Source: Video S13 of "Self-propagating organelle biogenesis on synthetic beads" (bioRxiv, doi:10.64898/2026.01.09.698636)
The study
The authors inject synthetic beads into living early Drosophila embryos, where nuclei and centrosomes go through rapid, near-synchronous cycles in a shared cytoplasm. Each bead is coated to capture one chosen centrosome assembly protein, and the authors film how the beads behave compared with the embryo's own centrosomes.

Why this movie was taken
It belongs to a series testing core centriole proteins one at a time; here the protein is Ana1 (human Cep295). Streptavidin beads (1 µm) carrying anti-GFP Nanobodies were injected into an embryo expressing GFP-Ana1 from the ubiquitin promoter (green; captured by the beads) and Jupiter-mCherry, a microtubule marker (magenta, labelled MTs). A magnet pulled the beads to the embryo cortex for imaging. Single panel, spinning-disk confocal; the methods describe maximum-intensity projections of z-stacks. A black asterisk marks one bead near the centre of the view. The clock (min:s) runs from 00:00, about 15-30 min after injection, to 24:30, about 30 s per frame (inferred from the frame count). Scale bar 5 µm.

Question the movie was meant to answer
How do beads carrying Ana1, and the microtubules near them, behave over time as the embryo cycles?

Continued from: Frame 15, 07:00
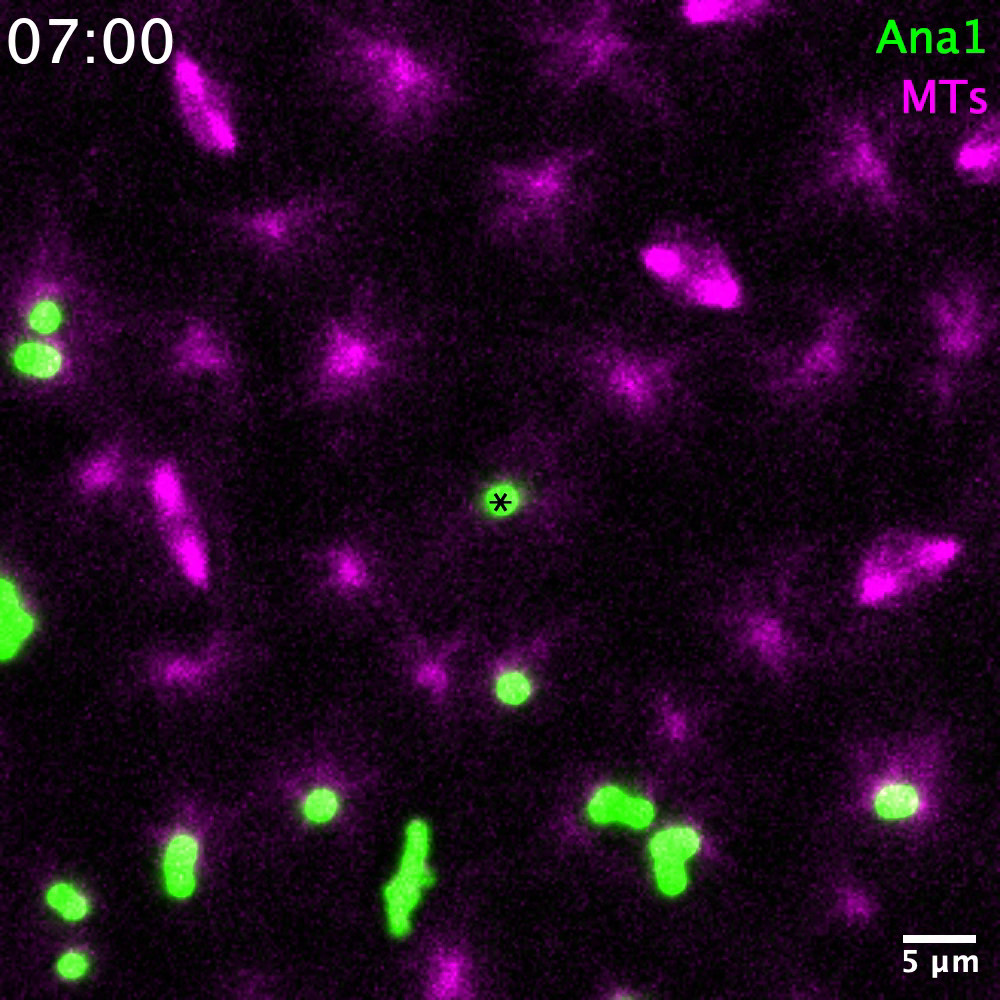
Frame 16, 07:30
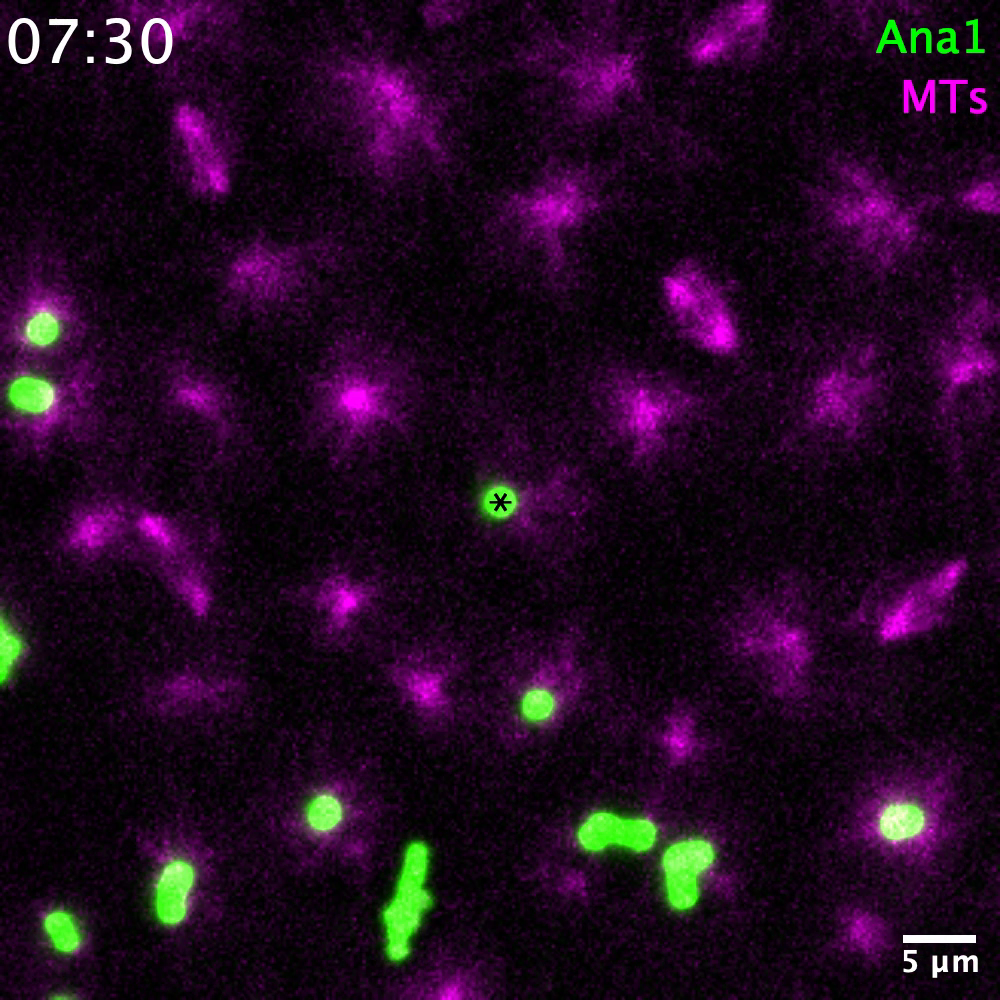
The central spindles are disassembling as telophase ends. Their Jupiter signal drops in 30 s with only slight shortening, leaving thin-edged, partly hollow bundles, probably as midzone microtubules depolymerise with Cdk1 low. The same fading occurred around 00:30, supporting a cycle of about 7 min. Meanwhile several polar asters regain brighter, compact cores, but no clear centrosome pairs yet.

Some Ana1 beads follow. The right-hand bead's halo becomes stronger and more even, and the left group's two parts, both with microtubule halos, move from about 3 to 4.5 µm apart. Neighbouring asters shift together by about 3 µm while the upper bead lags, so local microtubule-based pushing or tethering is plausible. The asterisked bead gains only a faint one-sided haze; the long chain remains bare.

Most spindles, asters and beads now shift about 1-3 µm in one direction relative to the asterisked bead. Because the view stays centred on that bead, this shared shift is probably largely its own movement, unlike the outward spreading 30 s earlier.

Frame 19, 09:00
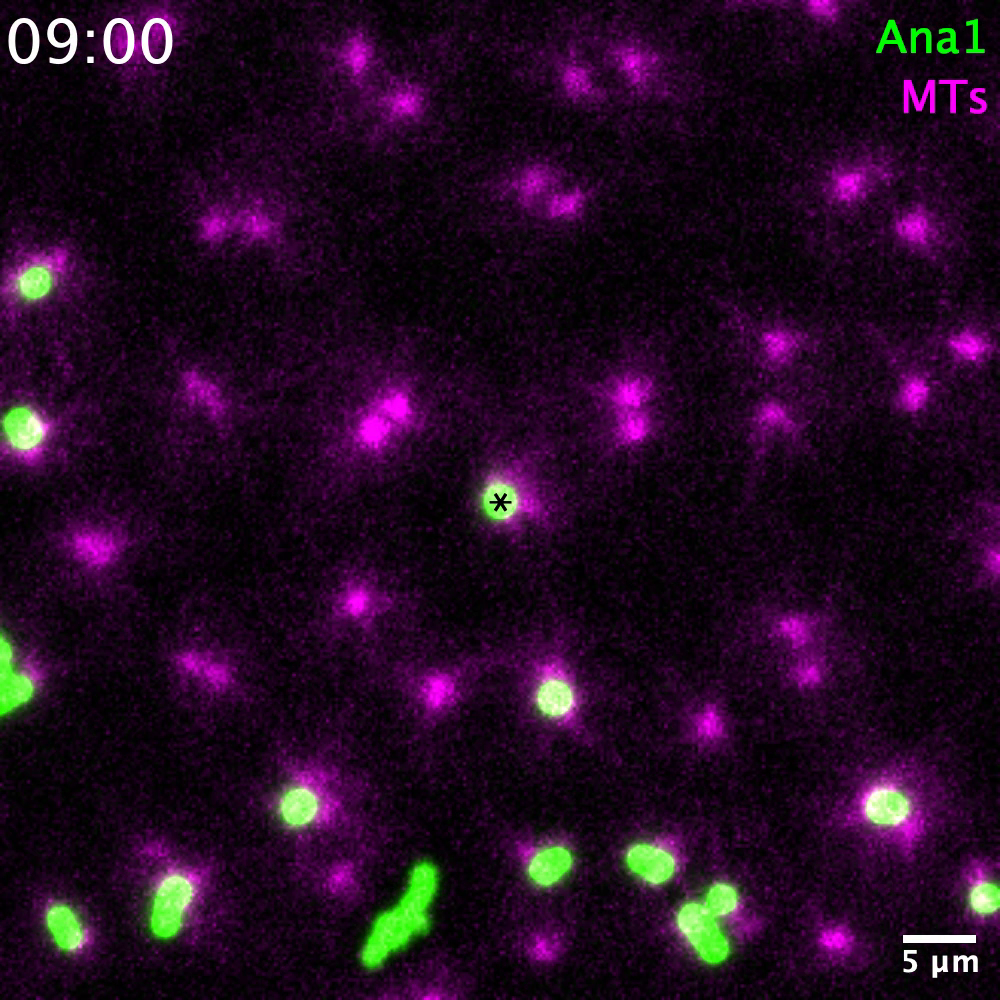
The embryo leaves mitosis and its centrosomes separate for the next cycle. Central spindles are faint strands at 08:00 and gone by 08:30, while polar asters resolve from 08:00 onward into compact pairs, about 2.5-5.5 µm apart by 09:00. The first cycle's separation suggests a period of roughly 7.5-8 min.

The two asters flanking the asterisked bead, with no central spindle between them, also become doublets. Both trace back frame by frame to foci that left this bead's aster at 01:00-02:30. Bead-released foci can therefore double in step with the embryo's centrosomes, as expected if they contain centrioles and not expected of passive scaffold; whether those were made on the bead or captured earlier stays open. Three smaller foci below, also traceable to beads, stay single.

Ana1 beads strengthen together. The asterisked bead recovers a lopsided aster by 09:00, so its telophase loss now looks more like a delay within the same cyclic response. A cluster splits by 08:30 and its halves lie about 7 µm apart by 09:00; the left pair widens from 4.5 to 10 µm. Microtubule caps on the halves' outer sides, with little in the gap, suggest outward pulling, perhaps by dynein, as well as pushing. The bare chain stays intact, consistent with separation needing microtubules.

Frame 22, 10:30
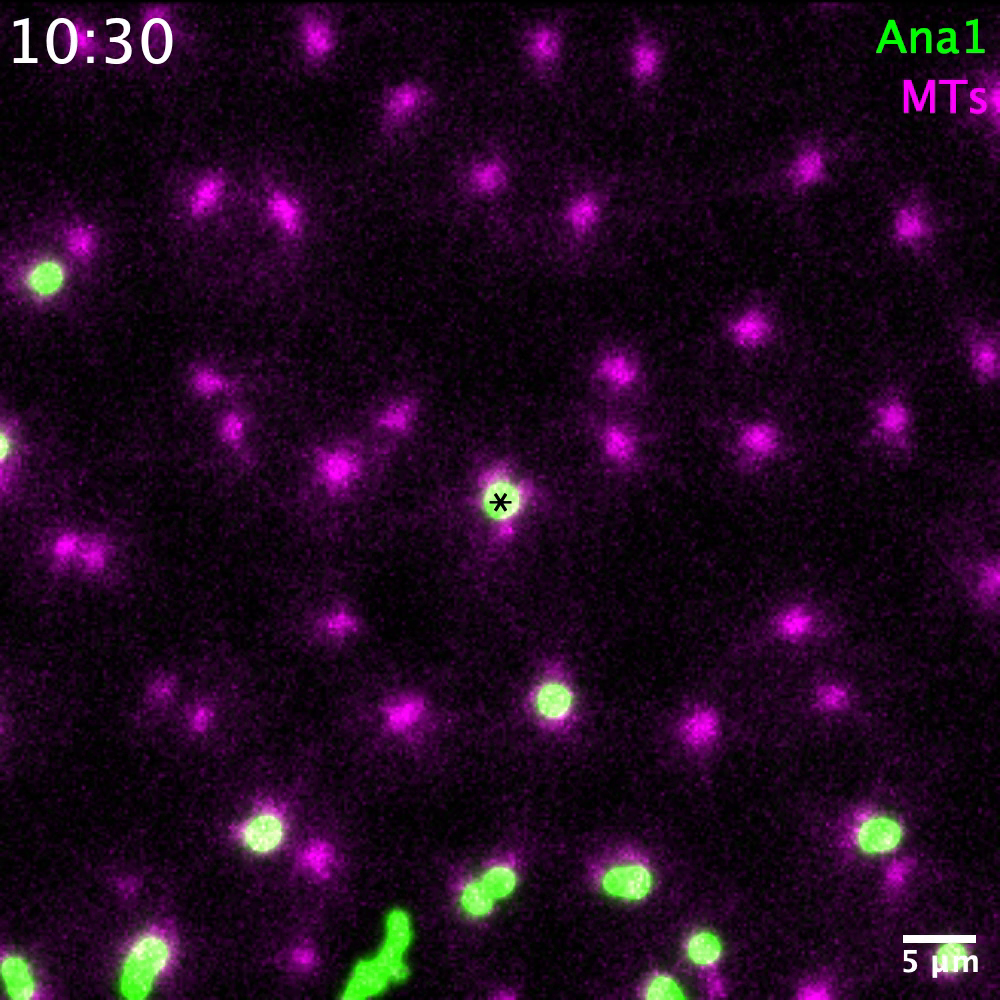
The embryo is back in early interphase, and its centrosome pairs move around the daughter nuclei, widening from about 3-5.5 to 5.5-8 µm apart. At the equivalent stage last time (02:30) they were 7-9 µm apart, so this cycle may be slightly longer.

The Ana1 beads repeat their earlier behaviour. Beside the lower-left bead, a one-sided bulge of its aster becomes a compact focus and moves steadily out, from about 2 µm at 09:30 to 4 µm now, brightening as it goes. The right-hand and upper-left beads release similar foci, and a small one emerges from the asterisked bead. Such timed recurrence favours repeated production at the bead, either of shed scaffold or of copies from a retained, duplicating centriole. One cluster also frees a bead; the bare chain stays intact.

The flanking doublets separate to about 5 µm, like genuine centrosome pairs, and another aster farther left splits late. The three lower foci remain single, so free foci may be of two kinds, only some containing duplicated centrioles.

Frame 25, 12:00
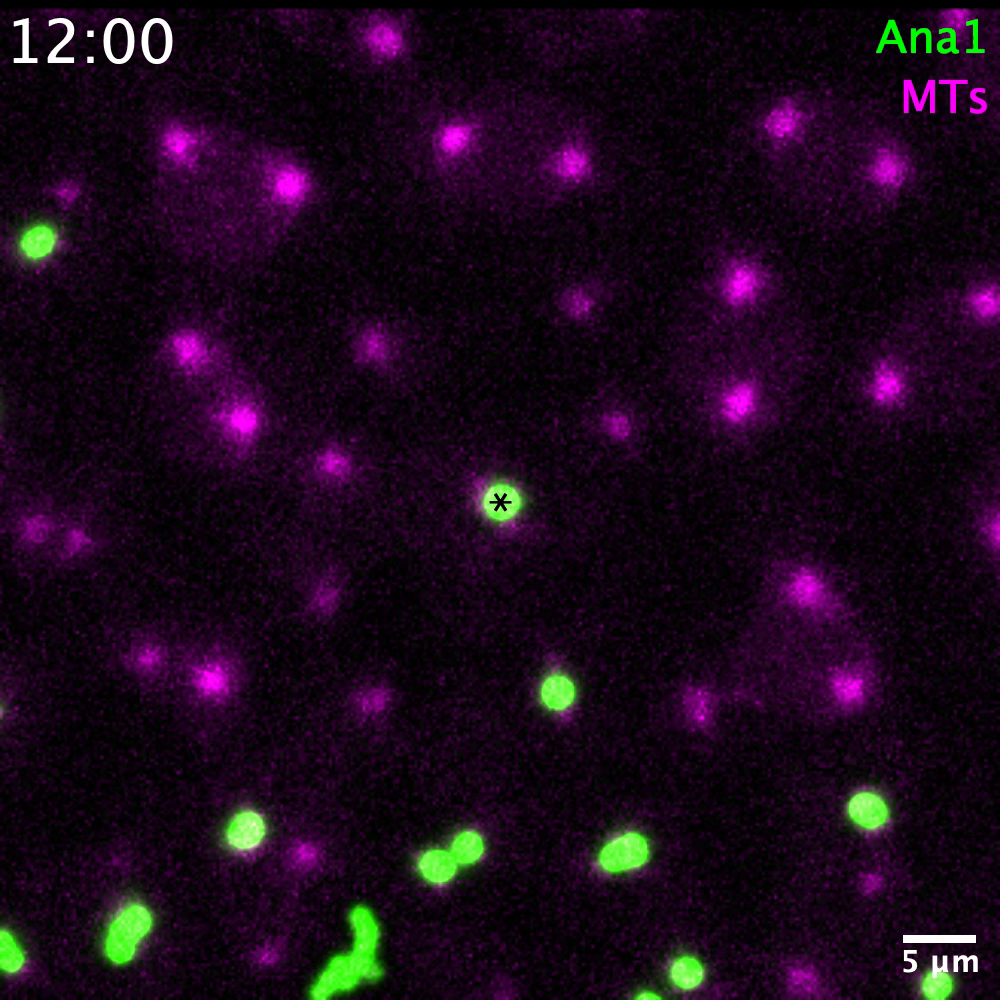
The embryo approaches its next mitosis, and centrosomes next to nuclei regain microtubules while Ana1 beads and free asters lose theirs. The pairs dim by 11:30, then rebound as bright, round foci mostly about 8 µm apart, as at 03:30. A round Jupiter haze, already visible at some nuclei by 11:00, lies between many pairs, so faint haze alone does not prove envelope breakdown.

The free doublets flanking the asterisked bead separate to about 9 µm, yet stay dim with no haze between them. This weakens my suggestion that foci fade because they lack centrioles: nuclear proximity may instead support recovery, perhaps by supplying Ran-GTP or factors held near the nucleus.

The beads lose most of their halos by 11:30, although Ana1 stays strong. The right-hand bead's focus moves from about 3 to 5 µm away, but the lower-left bead's focus dims and nearly stalls. The asterisked bead's small focus fades without visibly detaching, so not every bulge completes release.

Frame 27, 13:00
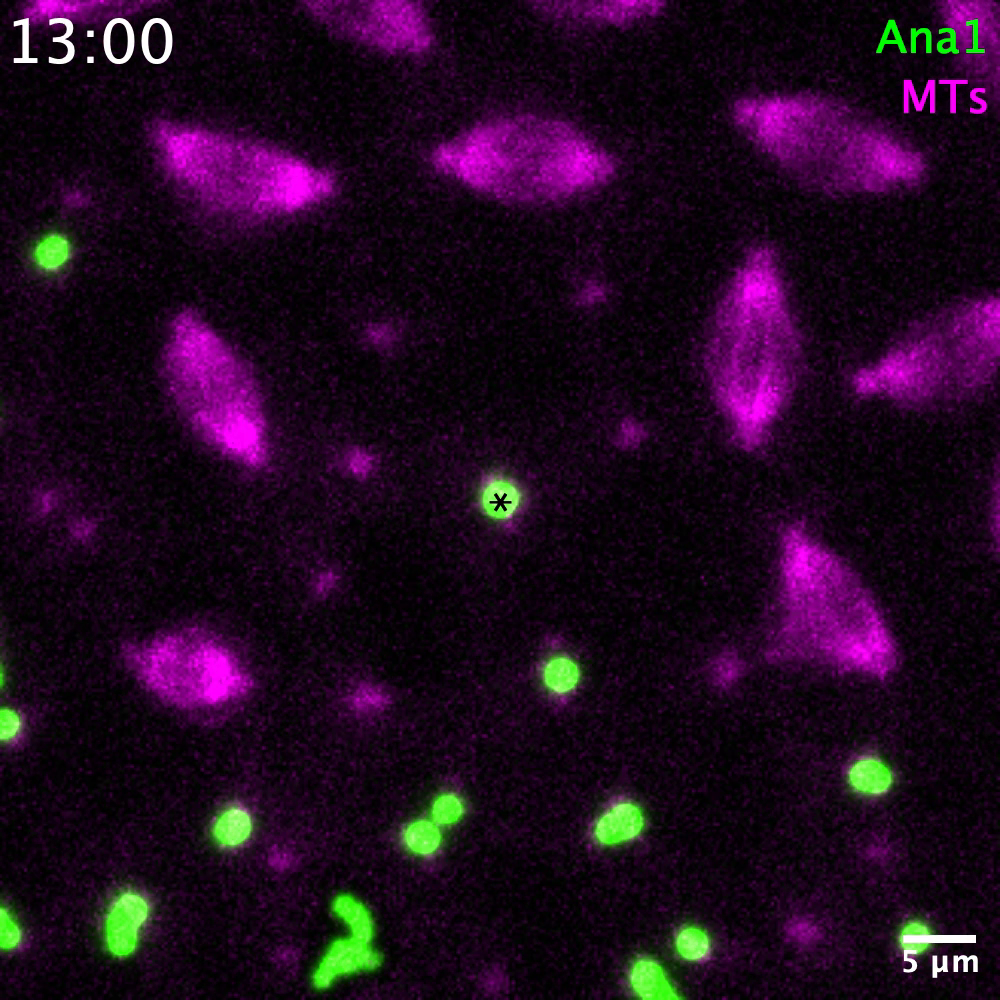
The embryo enters mitosis again. By 12:30 Jupiter fills the nuclear regions between centrosome pairs, and by 13:00 most hold dense, tapered spindles about 11-13 µm long. The matching step came at 04:00, so this cycle lasted roughly 8.5 min, consistent with the gradual lengthening known for late syncytial cycles.

Free centrosome-like pairs flanking the asterisked bead stay dim and build no spindle, supporting a need for chromatin. One spindle tests this: it is triangular, its third corner reaching toward a free aster that moves to within about 3 µm. This aster traces back to a focus that left a bead cluster at 01:30-02:30, so a bead product now meets a spindle. Chromatin-dependent microtubules are probably being focused or tethered there, yet the aster stays weak. Nuclear proximity alone may therefore not restore a focus.

Ana1 beads keep only thin rims despite strong Ana1. Foci released by the lower-left and right-hand beads stall about 4 and 5 µm away and fade. Lower beads, including the bare chain, drift about 1-2.5 µm together, so this is probably flow or the centred bead's own movement.

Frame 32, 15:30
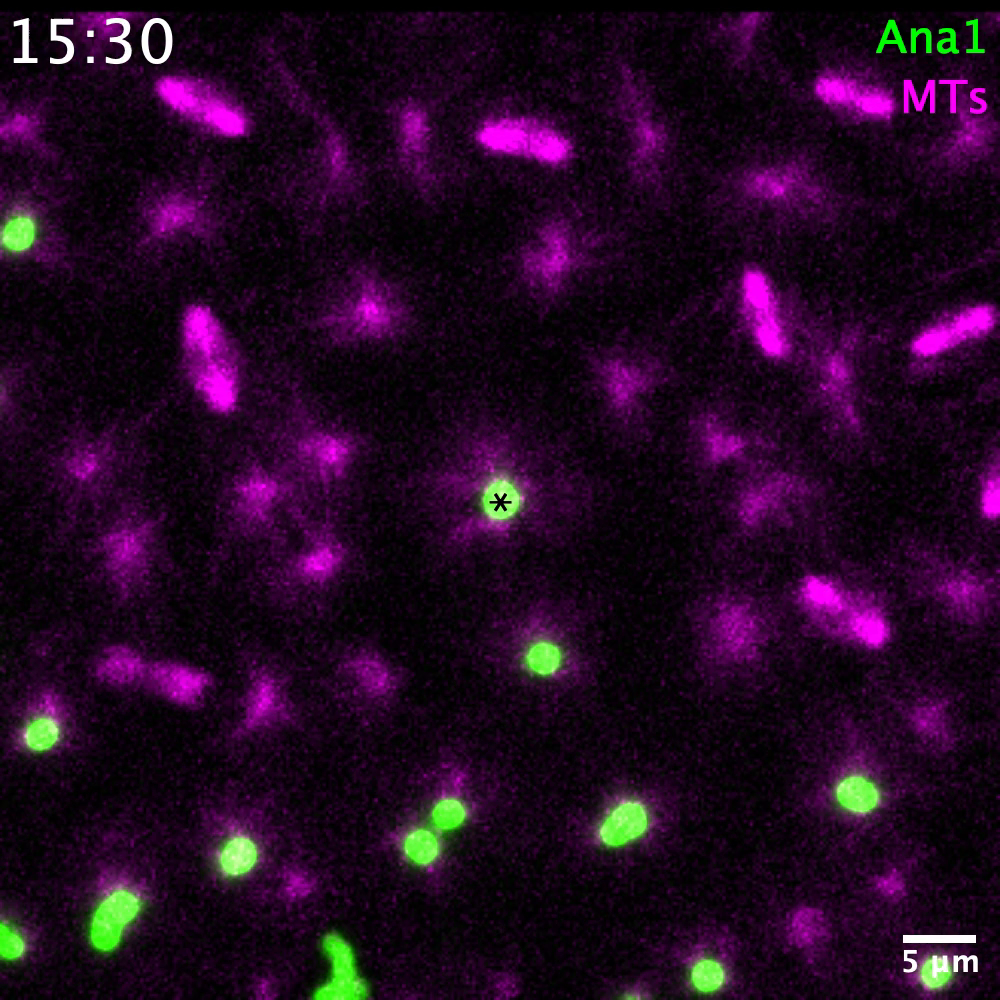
The embryo passes from metaphase through anaphase into telophase, 8.5 min after the same steps last cycle. Spindles lengthen gradually until 14:30 (one from about 13 to 17 µm). By 15:00 most have parted into central bundles and splayed polar asters, and by 15:30 the bundles are dense, about 6-7 µm long and mostly thinned at the middle. Falling Cdk1 probably lets midzone microtubules bundle and astral ones grow. One lower-left spindle lags 30 s, then catches up.

The triangular spindle becomes bipolar by 14:00 and divides normally, so the nearby free aster did not become a lasting third pole.

Some free asters enlarge by 14:30, before spindles come apart, favouring a cell-cycle signal over tubulin released from them. The asterisked bead follows, jumping from a rim at 14:30 to a radial aster at 15:00. It keeps this at 15:30, unlike last telophase. Other Ana1 beads gain weaker, often one-sided halos, but the chain stays bare: bead activity recurs with mitotic exit, though unevenly.

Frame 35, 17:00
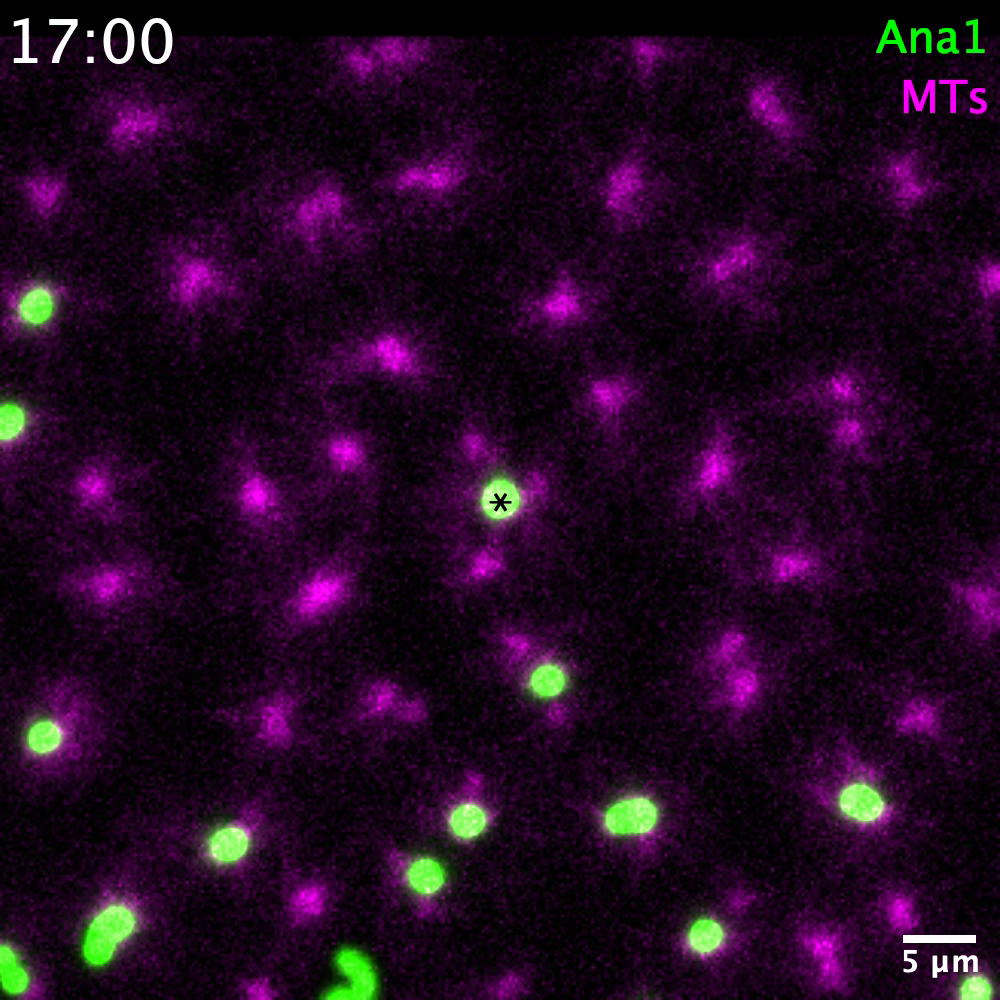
The embryo exits mitosis and reaches centrosome separation again. Central spindles fade at 16:00, are faint strands by 16:30 (8.5 min after the same step last cycle) and gone by 17:00, probably as midzone microtubules depolymerise. Polar asters condense, and a few resolve into pairs about 2.5-3 µm apart; many remain single or elongated.

Two of the earlier bead-derived foci that stayed single last cycle, including the one that met the triangular spindle, now become doublets. They seem to have gained the ability to duplicate, a cycle later than the foci flanking the asterisked bead.

The Ana1 beads produce foci on the same schedule. The asterisked bead's radial aster collapses first into two foci on opposite sides, visible by 16:00-16:30 and moving from about 3 to 4.2-4.8 µm away, and a third appears by 17:00. The bead below, with only a weak halo at 15:30, now has two. No neighbouring centrosome visibly arrives to supply them, and three at once fit poorly with one retained, duplicating centriole. Several centrioles forming or held on one bead fit better, though some foci may only be shed scaffold.

Two touching beads part steadily, from about 3 to 5 µm, with microtubules mainly on their outer sides, again consistent with pulling. The bare chain releases nothing.

